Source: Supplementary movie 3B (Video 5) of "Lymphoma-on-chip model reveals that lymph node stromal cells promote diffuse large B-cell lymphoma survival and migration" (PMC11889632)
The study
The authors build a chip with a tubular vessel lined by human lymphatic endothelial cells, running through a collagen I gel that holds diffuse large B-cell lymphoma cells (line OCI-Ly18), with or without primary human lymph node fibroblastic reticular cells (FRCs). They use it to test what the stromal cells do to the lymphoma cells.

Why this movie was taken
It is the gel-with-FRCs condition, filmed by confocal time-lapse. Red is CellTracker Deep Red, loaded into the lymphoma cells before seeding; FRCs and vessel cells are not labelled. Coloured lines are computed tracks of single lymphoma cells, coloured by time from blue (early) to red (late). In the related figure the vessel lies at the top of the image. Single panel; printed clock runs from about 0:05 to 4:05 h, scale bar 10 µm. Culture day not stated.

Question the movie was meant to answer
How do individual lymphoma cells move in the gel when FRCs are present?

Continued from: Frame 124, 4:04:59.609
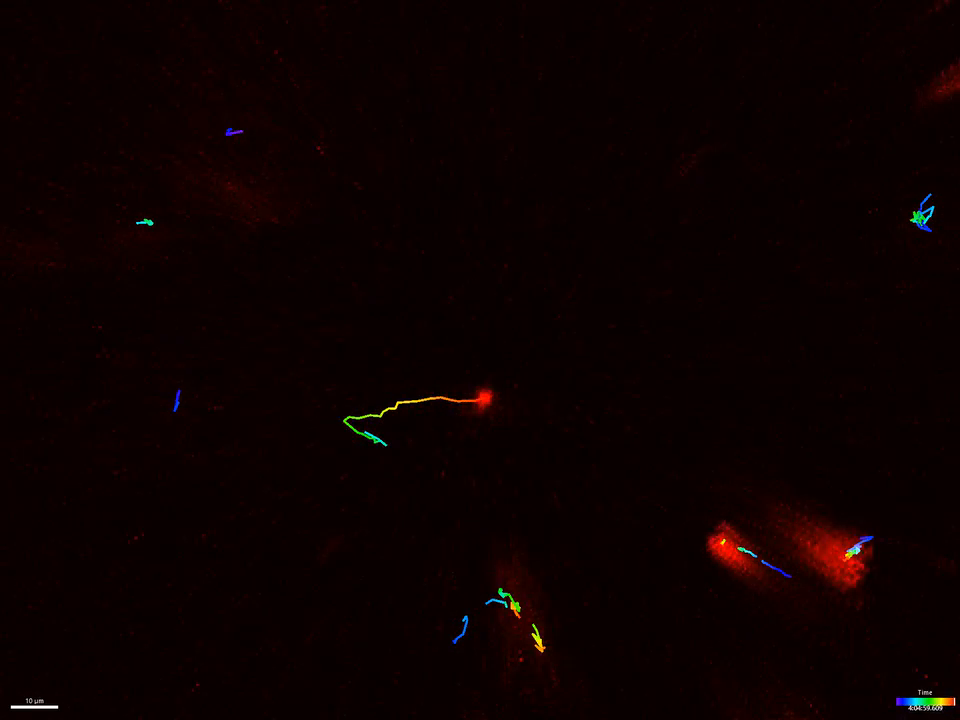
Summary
In this lymph node model, lymphoma B cells share collagen I with fibroblastic reticular cells (FRCs), which could supply paths, chemokines or survival signals. One lymphoma cell clearly migrated. It mostly lingered until about 0:41, crept onward until 1:01, then moved about 11 µm by 1:32. It stalled and reversed between 1:32 and 2:35, backtracking about 8 µm, then turned again and travelled about 30 µm on a fairly steady course by 4:05. Its path averaged about 0.3 µm/min in steps and stalls, probably amoeboid squeezing delayed at tight pores, although neither pores nor protrusions were resolved.

The companion transmitted-light movie of the same field shows what the labelled view cannot: throughout, this cell stays close to one elongated stromal cell, probably an FRC. It moves out along a process, reverses as that process thins, and then travels beside a newer process that extends in its final direction.

A fainter lower cell traces an arc of about 15 µm. The strongly labelled cell slid inward along its perspective streak, mainly before 1:32, then stayed put; movement in depth is likely. The right-edge cell faded over the first two hours, while the strongly labelled cell's neighbour brightened in place until about 2:50, probably both through depth.

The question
Partly answered. With FRCs in the gel, lymphoma cell movement is slow, intermittent and uneven between cells: one explores, reverses and then persists along a stromal process, one creeps, and the others mostly stay local. The frames at 0:41, 1:32, 3:11 and 4:05 show the migration best; 2:06 and 2:40 show the reversal. Images are renewed only every five minutes, tracks are broken, and perspective mixes depth with lateral movement, so speeds are approximate and the immobile fraction is uncertain. In the FRC-free companion movie, the seven brightest traceable cells moved less than 0.1 µm/min on average, with no comparable run. That agrees with FRC-assisted movement, but it is one field against one, most cells here were also nearly still, and the stromal cells are identified by shape only.

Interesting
1. The mover's turns match the reshaping of the neighbouring stromal cell. Adhesion to an FRC process, collagen aligned around it, chemokine, or pulling by it could explain this. The spatial match is fairly certain in projection, contact and cause are not. Label FRCs, image collagen by reflection or second harmonic, and block CXCR4, integrins or myosin II.

2. Neighbouring cells differ greatly in motility. FRC proximity, local collagen density, cell-cycle state or poor viability could explain this. The difference is moderately certain, given hidden depth movement. Combine 3D tracking with viability and cell-cycle reporters, and relate speed to FRC distance.

3. The lower cell's signal carries two separate track fragments that both extend late, so one cell probably cannot own both. They could be two overlapping cells, daughters of a division, or one diffuse signal split by software. Confidence is low, and no division was seen. A nuclear label and unprojected optical sections would decide.

